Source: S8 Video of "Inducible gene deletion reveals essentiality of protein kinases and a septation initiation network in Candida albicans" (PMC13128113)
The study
The authors remove selected protein kinases from the wild-type strain SC5314, by inducible gene deletion or by auxin-induced protein degradation, and observe growth and cell form.

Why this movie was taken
It follows cells during removal of the uncharacterised kinase encoded by orf19.5376, whose closest relative by sequence in Saccharomyces cerevisiae is Elm1. The only remaining copy of the gene is fused to an auxin-inducible degron (AID*), and the cells express the OsTIR1 protein needed for degradation. Cells grown in liquid YPD were placed in a dish, covered with a YPD agar pad containing 1 µM of the auxin analogue 5-Ad-IAA, and kept at 30°C. Single panel, transmitted light (DIC), greyscale; there is no fluorescent marker. One image every 5 min for 24 h (289 frames); the clock at lower right shows hours:minutes. No scale bar is visible. Untagged control cells are in a separate movie.

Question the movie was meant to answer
How do the growth, division and shape of the cells change over time, if at all, when this kinase is depleted?

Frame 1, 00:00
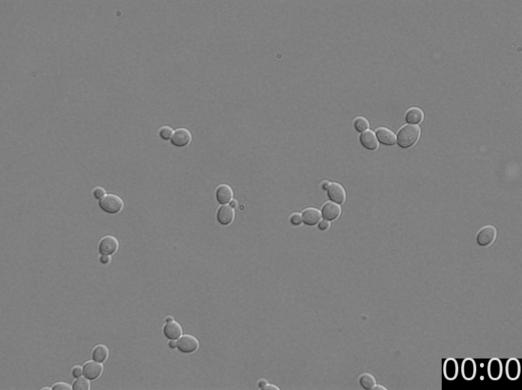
These are *Candida albicans* cells growing as budding yeast. In this form, a mother cell directs wall and membrane growth into a bud through a narrow neck. A septin ring at the neck marks where the nucleus will divide across and where the septum will later form. The bud first grows at its tip, then all round, which makes it oval. In *S. cerevisiae*, Elm1 works at the neck: it stabilises septins and, through Hsl1, promotes removal of the Cdk1 inhibitor Swe1, and its loss gives elongated buds and a G2/M delay. Whether the orf19.5376 kinase does the same job here is what the movie tests. 5-Ad-IAA should make OsTIR1 bind the AID* tag, so that the kinase is ubiquitinated and degraded by the proteasome; DIC cannot show the protein level itself.

At the start the cells look like an actively dividing, unsynchronised yeast population. Mothers are smooth and oval, and most carry a bud, from just emerged to more than half the mother's size. All the buds are round with pinched necks, and no cell has formed a filament. Small groups, such as the central three-mother chain with three buds, suggest that daughters rebud before separating. Growth and polarity therefore appear normal, probably because depletion has barely begun.

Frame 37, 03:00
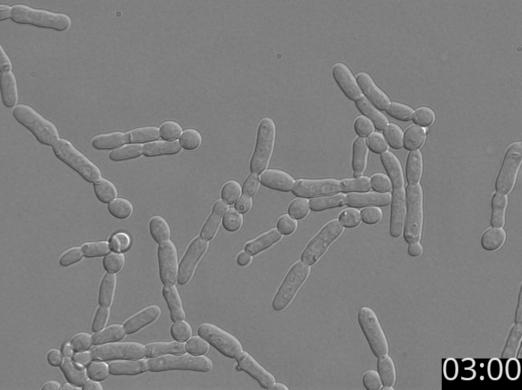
The cells have switched from making oval buds to making elongated ones, while continuing to grow and bud. Buds already well formed at the start still rounded up, but small or newly emerged buds kept extending from the tip and were clearly elongated by 01:00. A bud's fate therefore seems to depend on its stage when the kinase falls, as expected if the switch from tip to all-round growth fails.

The elongated daughters then bud mainly at their far ends and stay attached, building chains. The single cell at the right edge budded by 00:30, and its daughter budded about 90 min later, while the mother shows no second bud. Pinched junctions make these pseudohypha-like chains, not parallel-sided true hyphae. Second-generation compartments are often longer and wider, perhaps because depletion deepens.

Persistent Swe1 inhibition of Cdk1 or faulty septins could cause this, as in *elm1* mutants, but neither is visible. In the separate movie of auxin-treated control cells, buds are still oval at 03:00, so the drug and pad alone are unlikely to explain the change.

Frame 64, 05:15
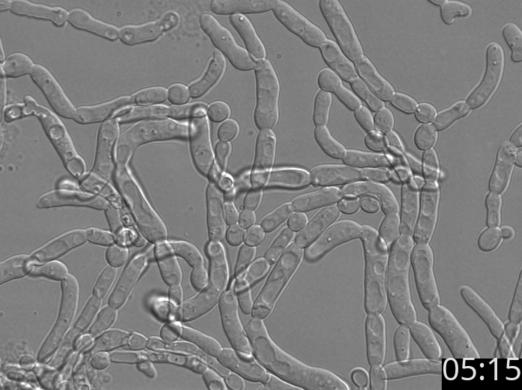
The chains are still proliferating without restored oval budding, but two have now lost compartments. The tip bud emerging at 03:00 in the right-hand cluster became a long compartment that budded by about 04:10, so a cycle near 70 minutes is still possible. Round mothers can also rebud: one in that cluster made an elongated branch from about 03:10, and the right-edge mother put out a new bud at 04:20, so its earlier silence was delay, not arrest.

Compartments are now wider, with large vacuoles, as if growth outpaces division. One upper-centre compartment put out two buds at the same end by 04:30, and both elongated. That probably reflects loosened control of one bud per cycle, or several nuclei; DIC cannot tell.

In the left-hand chain, adjoining compartments shrank and turned granular between 04:10 and 04:30. The free-lying chain at upper left gives the clearest failure. Its end bud was still growing at 05:10, but by 05:15 it had shrunk, with a granular cloud just beyond its tip, and the compartment behind it had narrowed too. The young tip wall probably burst and spilled cytoplasm. Because nothing touches this chain, crowding is not needed for failure.

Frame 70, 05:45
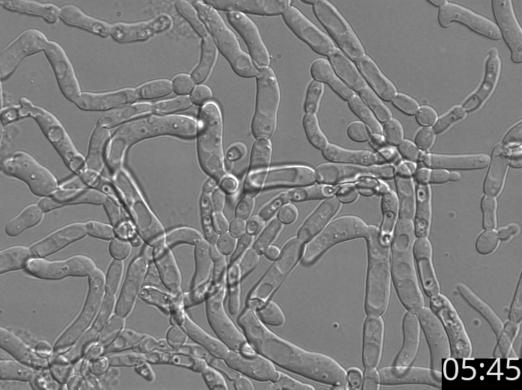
Compartment failure now spreads through several chains while others keep growing. The lower-centre tip compartment, still swelling at 05:20, had collapsed into a shrunken, granular shell by 05:25. Loss within one frame suggests that its wall burst under turgor. Other compartments change more gradually: round inclusions appear and the cell narrows, as in the central upright chain from 05:25–05:30.

In the right-hand cluster, the compartments of the outer vertical chain narrow largely together by 05:35. The arched branch's downward arm follows by 05:40 and its neighbours by 05:45. Incomplete septa could let one rupture drain connected neighbours, but DIC cannot show whether their cytoplasm is shared. A free-ended chain at upper right narrows between 05:25 and 05:35, leaving a small nub at its tip. That again makes crowding alone a weaker explanation.

Growth and budding still continue: a tip beside the right-hand junction lengthens markedly, and a lower-centre compartment adds a bud. Polarised growth and budding therefore outlast the growing loss of cell integrity.

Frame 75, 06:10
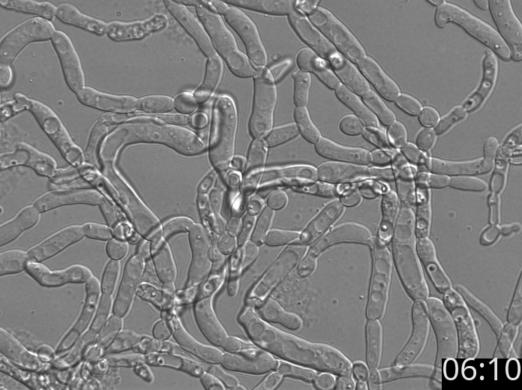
Compartments now burst at sites of active growth, and the broad curved compartment below the right-hand cluster gives the clearest evidence yet. Its free tip pushed out a protrusion from about 05:55 that swelled round, unlike its elongating counterparts. Between 06:05 and 06:10 it collapsed, leaving a granular cloud outside, probably spilled cytoplasm. New, thin tip wall probably yielded to turgor.

The curved parent narrowed in the same interval, and by 06:10 the upright compartment joined to it is also narrower, with vacuole-like bodies outlined. That strengthens the case for open or leaky septa, though independent failure is possible. The bent chain at lower left and the right-edge chain, including its original round mother, have also shrunk.

Intact cells keep budding: two buds appeared from about 05:50 at successive junctions of the central upright chain and were elongated by 06:10. The polarity defect therefore persists, while loss of integrity increasingly limits survival.

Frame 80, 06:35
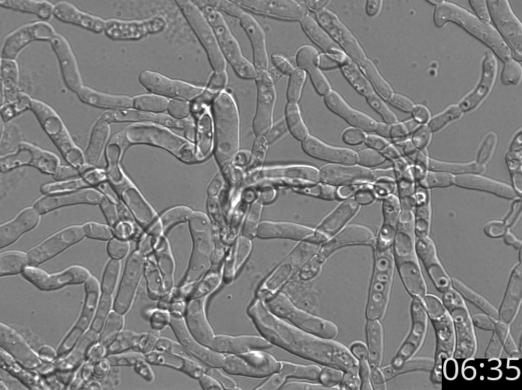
The deflation of the central upright chain is a clear sign that joined compartments fail together. Its upper bud was still extending at 06:15. By 06:20 the upright compartment, its lower branch and the compartments above the shared junction had all narrowed. By 06:25 the upper bud had disappeared, leaving faint granular remains. Probably the weak wall of the bud gave way, and incompletely sealed septa let turgor drain from its neighbours, though the rupture itself is not resolved.

In the right-hand cluster, two compartments sharing a junction and the broad upright compartment above them had narrowed together one frame earlier, between 06:10 and 06:15, exposing vacuole-like bodies. At left centre, a compartment at the right end of the large arch collapsed between 06:20 and 06:25, and the arch itself shrank by 06:30, as if the loss passed from one to the next.

The failure remains local to each chain. The neighbouring chain added a bud at its end by 06:25, the upper-right chain has a new one, and the branch beside the broad lower-centre compartment lengthened by about half. Survivors therefore keep making wall and polarising growth, without recovering oval form, and their new tips may be the next weak points.

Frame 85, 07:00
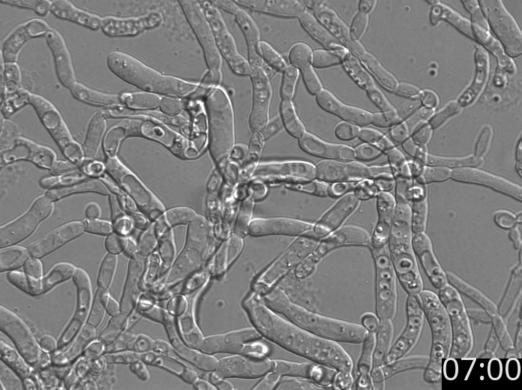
The surviving compartments keep building wall at their tips while attached neighbours go on failing. The free branch at upper centre is roughly half as long again, and the lower-centre branch also extends strongly; neither shows a new constriction, so growth still appears to outrun division. Bud initiation persists too: a small round bud appeared on the left-hand chain by about 06:50.

At upper right, the broad compartment narrowed between 06:35 and 06:45 and its round end bud shrank, with granular material beside it. This supports the idea that new buds are weak points, although which part failed first is not resolved. In the large arched compartment at left centre, already shrunken by 06:30, the contents go on condensing around vacuole-like bodies.

Shrinkage is not always final. In the right-hand cluster, the broad upright compartment that narrowed at 06:15 is broad again by 06:50, though it now holds a dense inclusion. A leak may have resealed, letting the cell regain turgor; passive relaxation of the wall after death would be the alternative. Tip growth without rupture in other branches suggests that elongation alone is not immediately lethal.

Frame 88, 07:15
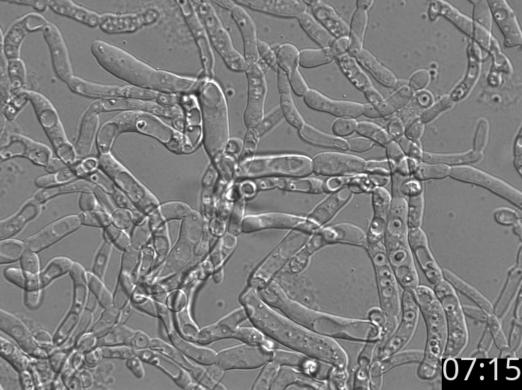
Turgor loss reaches further chains, and it is still abrupt, but some compartments regain width. At upper centre-left, the chain of short compartments ending in a round mother narrowed between 07:00 and 07:05, exposing vacuole-like bodies. Between 07:05 and 07:10 both arms of the forked compartment at lower centre shrank together, with dark edges and sharp vacuole outlines. By 07:15 the fork was already widening and those outlines were fading. It may have resealed and taken up water, or its membranes may have broken so that the wall relaxed; DIC cannot decide yet.

Between 07:05 and 07:10, the oblique compartment beside the round body at upper right lost its outline and a granular cloud appeared there, probably spilled cytoplasm after lysis. The round body shrank around a dense inclusion at the same time.

The long lower-centre branch, smooth at 07:10, shows curved internal outlines by 07:15, probably the edges of a large vacuole, but it keeps its width and so has not lost turgor.

Survivors still extend: the free upper-centre branch lengthens slightly, a round bud appears beside the burst oblique compartment, and a bud crossing the hooked compartment at lower left elongates. Polarised growth thus continues beside the bursting cells.

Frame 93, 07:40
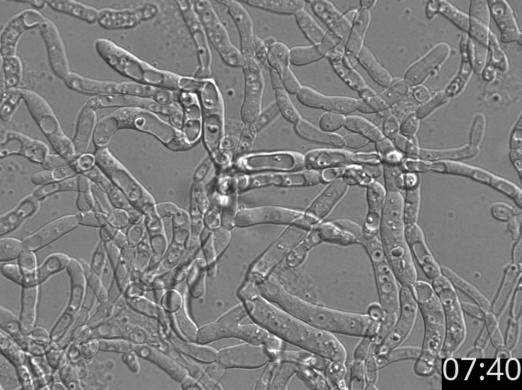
Collapse now runs through the connected chain at the centre, including branches that were still growing. Between 07:25 and 07:30 the free upper-centre branch, the upright compartment it joins and the two horizontal compartments beyond all narrowed, exposing vacuole outlines. The long right-hand branch on the same line is also narrowed by 07:40. Failure at nearly the same time along joined compartments again suggests leaky septa, although no breach is visible. The broad pale compartment left of centre shrank in that interval too.

The lower-centre fork takes the opposite course. By 07:20 it had regained its full width and its sharp vacuole outlines were gone, leaving fine granular contents. It does not visibly grow, so this could be resealing and recovery, or a dead wall relaxing once the membranes broke. The long lower-centre branch stays broad as its internal outlines fade, probably because a large vacuole fragmented or moved. Visible vacuoles alone therefore do not mark death.

Survivors remain polarised: the round bud at upper right became a compartment about three times as long, and another bud extends near the lower-left tangle.

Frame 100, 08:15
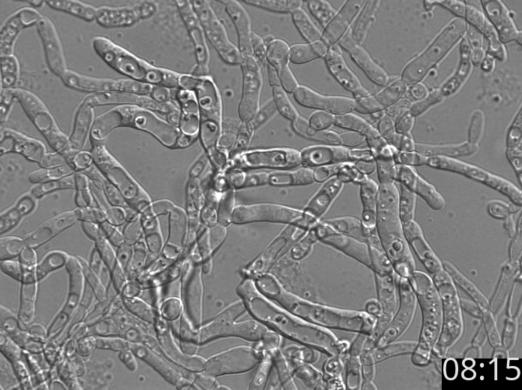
Turgor loss has swept the lower-centre chain within about ten minutes. The lower broad arm was still full at 07:55 but by 08:00 it was narrow with dense edges, and granular material lay near its tip, probably after a rupture there. In that same frame the contents of the oblique compartment meeting it at the shared junction began to draw away from the wall. The upper arm, called healthy in the 07:40 note, had clearly narrowed by 08:05, and round, vacuole-like bodies now stand out in it. The near-coincidence of joined compartments fits drainage through imperfect septa from one rupture, although no opening is resolved and independent failures remain possible.

Survivors still polarise growth strongly. The new branch right of the central junction has become a tube about three times as long as wide by 08:15, a previously short branch above the failing arms more than doubled in length, and the broad upper-right compartment kept extending. None has returned to oval budding.

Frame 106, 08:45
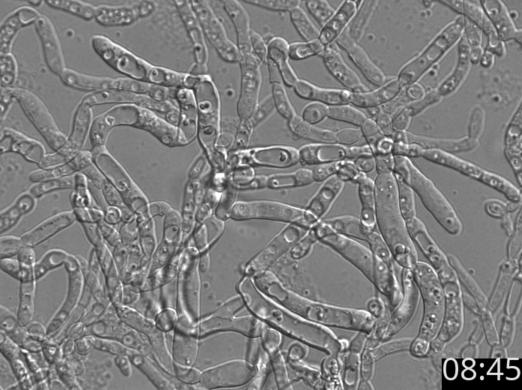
Turgor loss has now swept through the chain at upper right, including the broad compartment that was still extending in the last note. Its members were full and smooth at 08:25. By 08:30 the long curved compartment, its neighbours around the bend and the broad end compartment had narrowed, with dense edges and vacuole-like bodies showing. Such near-simultaneous loss along joined compartments fits one breach draining the chain through leaky septa. No breach is visible, however, and a shared local stress could do the same.

Nearby survivors keep building wall. The branch right of the central junction lengthens by roughly half, without a new constriction. The one above the deflated lower-centre arms extends too, its tip bending beside its neighbours, probably because they obstruct it. Both remain broad and smooth, so crowding and rapid elongation do not by themselves cause immediate collapse.

The central chain that deflated at 07:30 is still narrow, which suggests lasting damage there. In the right-hand cluster, by contrast, the broad upright compartment that narrowed at 06:15 is now wide and smooth, its dense inclusion reduced to a small body at its lower end. Shrinkage can therefore be reversed in some cells, and cannot by itself be read as death.

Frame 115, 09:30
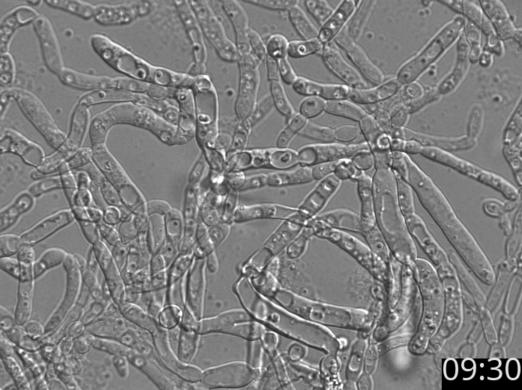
The lower-centre branch that was still extending in the last note has now lost turgor together with its neighbour. At 08:50 the horizontal compartment reaching the same junction had narrowed and a granular cloud lay inside the branch's curve, probably spilled cytoplasm. The branch itself thinned by 09:00 and filled with dense, vacuole-like bodies by 09:10. A fast loss followed by slower condensation fits rupture, with drainage through a leaky septum possible, although no breach is resolved. Continued extension therefore gave this branch only a brief reprieve.

The branch right of the central junction takes the other course: it lengthens by more than half again, still smooth and without a visible constriction. Tip growth thus continues to outrun division. The broad upright compartment beside it stays wide as a large internal outline, probably a vacuole, becomes clear by 09:20–09:30. A tube beyond its lower end also extends, apparently out of the focal plane, and a short new compartment appears near the upper-right chain. Surviving cells still polarise and bud, without recovering oval form.

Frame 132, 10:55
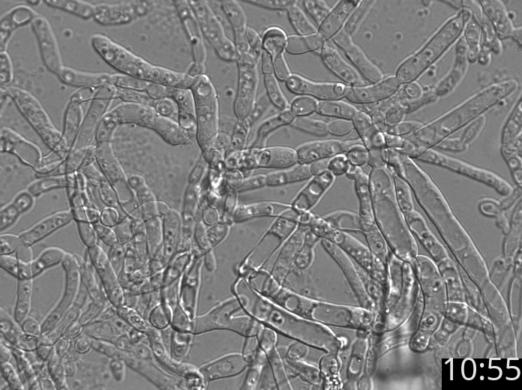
Surviving cells still start and extend new tubes, but the youngest tips continue to burst. Below the large arched compartment, an upright branch lengthened until 10:30, when its tip rounded up. By 10:35 the branch had shrunk and a granular cloud filled the arch ahead of it, probably cytoplasm spilled through new tip wall. A branch in the lower-centre tangle extended from 09:30 to about 10:00, then lost its smooth outline. The chain near the lower edge narrowed and turned dense between 10:30 and 10:40.

Other tips survive. A tube entering the lower-centre gap at 10:10 grew several-fold by 10:55, another broad tube extended from the right-hand junction toward the upper right, and the long right-hand branch kept lengthening. Polarised growth therefore persists while intact cells remain.

In the central chain deflated since 07:30, the upright compartment lost its dark edges and sharp vacuole at once between 10:05 and 10:10, and the upper-centre branch followed by 10:15. Their membranes probably broke, ending any chance of recovery. The upper-right chain that shrank at 08:30 looks different. Its outlines soften and its compartments fill out from about 09:55 without turning granular throughout, so it may still be alive.

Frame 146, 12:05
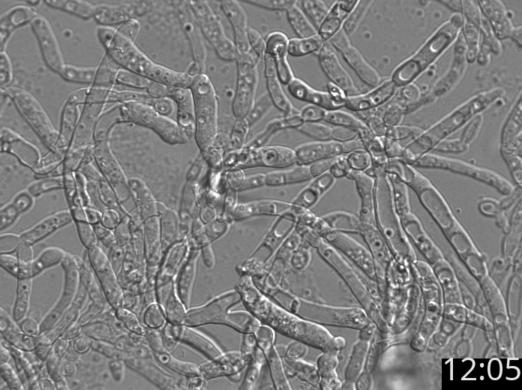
Turgor loss now takes most of the large survivors. Between 10:55 and 11:05 the broad upright compartment right of the central junction narrowed, its second shrinkage, and the tube at its lower end condensed into granular contents. The long right-hand branch showed clear vacuole outlines by 11:05–11:10 and the oblique upper-right branch by 11:15. All meet near that junction, again consistent with drainage through leaky septa.

The chain with the round body at upper centre, which had shrunk at 08:30, was full and smooth again by 11:25–11:40. Between 11:40 and 11:50 nearly all its compartments shrank around vacuoles once more. Regaining full width and then shrinking again suggests intact membranes, so its cells had probably recovered turgor, although they added no new growth.

Between 11:40 and 11:45 the lower-centre arm lost its clear interior, where a dark particle had shifted freely, and became granular throughout as it filled out. Its large vacuole probably ruptured and mixed with the cytoplasm. In the same frame a granular cloud appeared at the shared junction and the vacuole outlines in the arm above rearranged, so joined compartments changed together.

Growth persists elsewhere: a tube at upper left lengthens past the broad compartment there, and a new lower-centre tube extends from about 11:20. Neither returns to oval budding.

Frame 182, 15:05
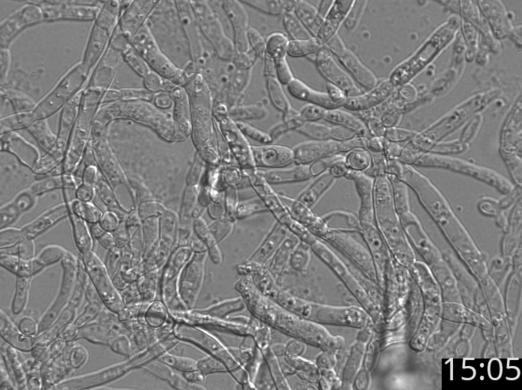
A few survivors still build polarised tubes across a mostly collapsed population, and even the most successful one fails late. From 12:35 to 13:05 the lower-centre chain pushed a tip up and left past the collapsed junction. It reached the central clump by about 13:35 and the upright compartment beyond by 14:35, still broad and smooth. By 15:05 this tube had narrowed and become dense-edged and granular, consistent with turgor loss. Its constrictions show that division continued at intervals. A small round compartment beside the fork shrank and turned granular between 12:35 and 13:05.

At upper left, broad tubes have advanced across the chains and probably displaced the large compartment there. A chain at lower left also extended past the round body, so growth capacity persists without oval budding.

In the upper-right chain that shrank for the second time at 11:50, sharp vacuole outlines disappear compartment by compartment between 13:10 and 13:45, starting near the end compartment. The right-hand branch changes similarly by about 14:00. This time granular contents remain, without refilling to a smooth form, so membrane breakdown after death is more likely than recovery.

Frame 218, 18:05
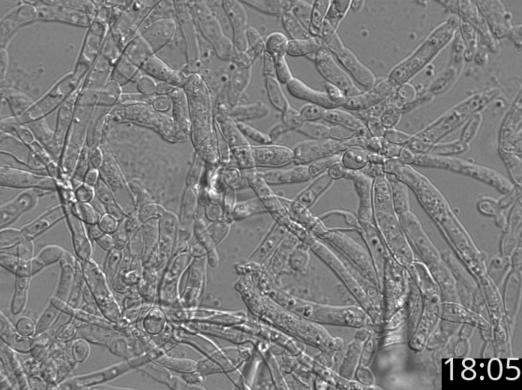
The few surviving chains, mostly along the left side and lower edge, still build polarised tubes, but the population keeps losing compartments. Between 15:05 and about 16:35, tubes in the lower bundle advanced toward the lower right. A broad, smooth tube also enters beside the left-hand chain, and another crosses the lower-left tangle by 18:05. Elongated growth therefore persists 18 hours into treatment, with no visible return to oval budding.

The youngest growth remains fragile. A short upright branch from the lower bundle extended by 16:05 but had lost its smooth, sharp edge by 16:35. It probably collapsed, although tilting out of focus could contribute.

The right-hand cluster is not wholly dead. The round body at its centre, whose inclusions still change position, puts out a bud by 17:35, and by 18:05 this has become a short tube. The surrounding chains show no evident growth while their internal outlines fade. In the collapsed upper-right end compartment, the clear interior and its sharp boundary disappear by about 17:50, probably as a remnant vacuole membrane breaks down. The long central tube that narrowed at 15:05 has not refilled. Dead walls evidently outlast internal membranes.

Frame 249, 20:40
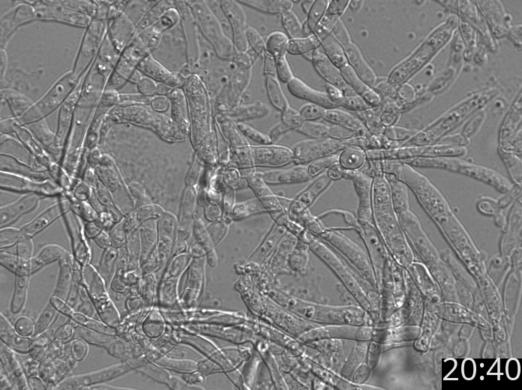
Surviving compartments still polarise growth more than 20 hours into treatment, even within the largely spent right-hand cluster. The short tube beside the round body extends steadily across the dead branches and stays smooth. The round body keeps its clear outline as the tube lengthens, so it is probably the living mother that feeds it. A constricted chain also grows down from the top edge, and a broad tube from the lower bundle reaches the collapsed upright compartments. None restores oval budding.

The left-hand survivors meanwhile fail in succession. The upper-left tube narrows around vacuole-like bodies between 18:25 and 18:30; these disappear between 19:50 and 20:15, suggesting later membrane breakdown. Small round compartments beside the left junction turn granular around 19:20–19:50, and the broad horizontal tube there narrows by 20:40. This sequence fits leaky septa, although independent failures remain possible. Even round compartments are not protected, so the fragility is not limited to elongated ones.

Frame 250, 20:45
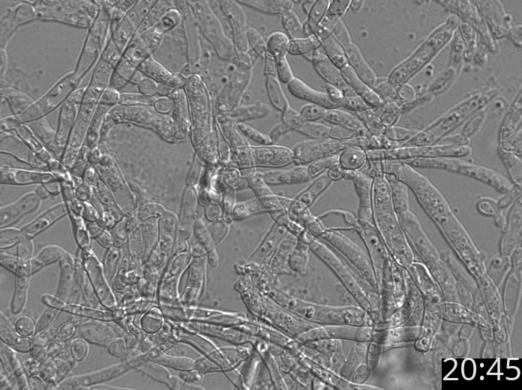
Turgor loss now sweeps through one of the last large surviving chains within a single five-minute interval. The oblique compartments running from the left-hand junction to the lower bundle narrow together, and the lower one changes from coarsely granular to a smoother interior with a sharp internal outline, probably a vacuole or retracted cytoplasm. The horizontal tube at the same junction thins further, and the tube arching over the round body at the left end of the bundle becomes thin and flatter. A side branch there swings from slanting to nearly horizontal, probably because slackening of the supporting chain pulls or releases its base.

This speed across connected compartments fits a single breach draining the chain through leaky septa, though no breach is visible and a focal shift may exaggerate the narrowing. The round compartment keeps its size, so not every neighbour drained.

Elsewhere, the narrow tube at the right-hand cluster and the lower tube crossing the collapsed upright compartments both advance slightly, so polarised growth continues.

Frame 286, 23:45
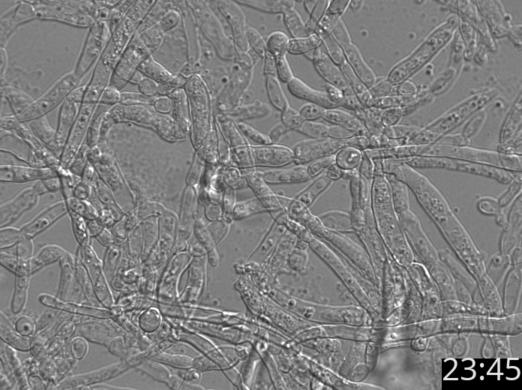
The few surviving compartments are still building wall at their tips almost 24 hours into treatment. The tube in the right-hand cluster and the lower tube crossing the collapsed upright compartments advance steadily and leave the field at the right by about 22:15 and 22:25. Neither visibly bursts, so a growing tip can survive for hours.

Beside the round body, a second outgrowth appears by 22:35 and extends down over the old compartments through 23:45. The round body thus seems to feed two branches, so it is alive within the mostly dead cluster, although overlap hides the exact join. Because the new growth is again elongated, these survivors give no sign of having regained normal bud shaping.

The drained left-hand chain has not refilled; its sharp edges fade and its contents become more granular, consistent with breakdown after death. Depletion therefore leaves growth and bud initiation possible, but shape control does not visibly recover and many cells lose integrity. Auxin-treated controls had filled their field with oval cells by 10 h, so the shape defect belongs to the tagged strain; no control covers these late hours.

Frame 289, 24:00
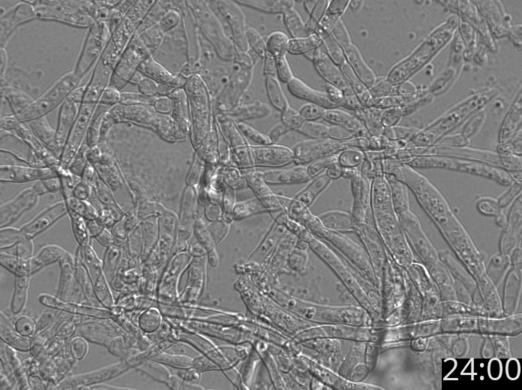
Turgor loss reaches the revived right-hand cluster in the last five minutes. Through 23:55 the round body, the tube running right from it and the downward outgrowth all kept clear edges. By 24:00 the round body has shrunk to a small oval around a dense inclusion, and the tube's edges have faded along much of its length. The outgrowth also looks fainter and its base is distorted. Failing together supports the idea that the round body fed both branches, with one breach draining them through open or leaky septa. The breach is not visible and could lie at the tube's tip, outside the field; a small focal shift may add to the fading. Some compartments regained their width after shrinking earlier, so this last frame cannot show whether the loss is final.

The lower tube crossing the collapsed compartments stays broad and smooth, so some cells remain intact at 24 h. The movie ends without restored oval budding: growth outlasts shape control, but loss of integrity affects most cells.

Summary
Budding yeast shape a daughter by switching bud growth from the tip to all round, then close the neck with a septum. At 00:00 these cells did this normally, making round buds on oval mothers. By 01:00 small or new buds were elongating, while well-advanced buds still rounded up. By 03:00 elongated daughters were budding mainly at their far ends and staying attached, forming pseudohypha-like chains with pinched junctions. Budding continued, at about 70 minutes in one lineage, and compartments widened around large vacuoles by 05:15.

Shrinkage and granularity appeared at 04:10–04:30. The first clear burst came at 05:10–05:15, at the growing tip of a free-lying chain, and failures spread from 05:25. Several young tips collapsed beside granular clouds, probably spilled cytoplasm, and joined compartments often shrank together. Shrinkage was not always final. One broad compartment that narrowed at 06:15 was broad by 06:50 and smooth by 08:45, and an upper-right chain that shrank at 08:30 was full again by 11:25–11:40. Both then shrank again. Other compartments turned granular and lost their vacuole outlines, often abruptly, probably as membranes broke. Most large survivors had failed by about 12:05. A few tubes kept extending, including one from a round body that budded at 17:35 in a nearly spent cluster and shrank at 24:00. At least one broad tube remained intact. Oval budding never visibly returned.

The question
After the degrader is added, shape changes first (00:00 against 03:00), then integrity fails (05:15, 06:35, 08:45, 15:05), while tip growth and budding persist in survivors (24:00). Division continues, since new constrictions form, but daughters stay attached and some tubes lengthen for long periods without one. In their own movie, auxin-treated control cells bud oval daughters and fill the field by 10:00 without visible chains or collapse, so the pad and 5-Ad-IAA alone do not explain the early defects. The deletion and K65R mutant movies also show elongated chains followed by collapse, which points to loss of the kinase and probably of its catalytic activity. After 10 h there is no control, and nutrient depletion may add to the losses. This movie shows neither kinase level, nuclei nor septa. Elongation fits an Elm1-like role: in *S. cerevisiae*, nearly all *elm1* mutant cells are elongated, and deleting *SWE1* with *ELM1* restores shape but not septins or cytokinesis [PMC13557712]. The extensive apparent lysis suggests an additional or stronger requirement here. Death is inferred most safely from spilled contents, or from granularity with lasting loss of vacuole outlines; crowding prevents reliable counting.

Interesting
1. Joined compartments shrink together (06:15–06:25, 07:25–07:30, 08:25–08:30). Septa may be incomplete, letting one breach drain a chain. I am fairly sure of the coupling, less of the cause. Photoactivated cytoplasmic GFP would test exchange; calcofluor and septin-GFP would show septum and ring structure.

2. Some shrunken compartments regain width and smoothness and later shrink again (06:15 to 08:45; 08:30 to 11:40 to 11:50). A leak may reseal and turgor return. I am confident of the shape changes, moderately that these cells were alive. A membrane-impermeant dye such as propidium iodide, followed through one cycle, would separate resealing from passive wall relaxation.

3. Young tips and bud sites often fail, most clearly at 05:15, 06:05–06:10 and 10:30–10:35; in the last two the tip rounded up first. Their new wall may be too weak for turgor, although other tips grow for hours. I am fairly sure of rupture there, unsure that tips generally fail first. Sorbitol rescue and a wall-stress reporter would test this.

4. A round body in a spent cluster produces two late tubes (17:35, 22:35). It may have stayed intact, or degradation may be incomplete or lost. I am confident that growth occurred, but not why. Fluorescently tagged kinase and regrowth of survivors with and without 5-Ad-IAA would distinguish these.

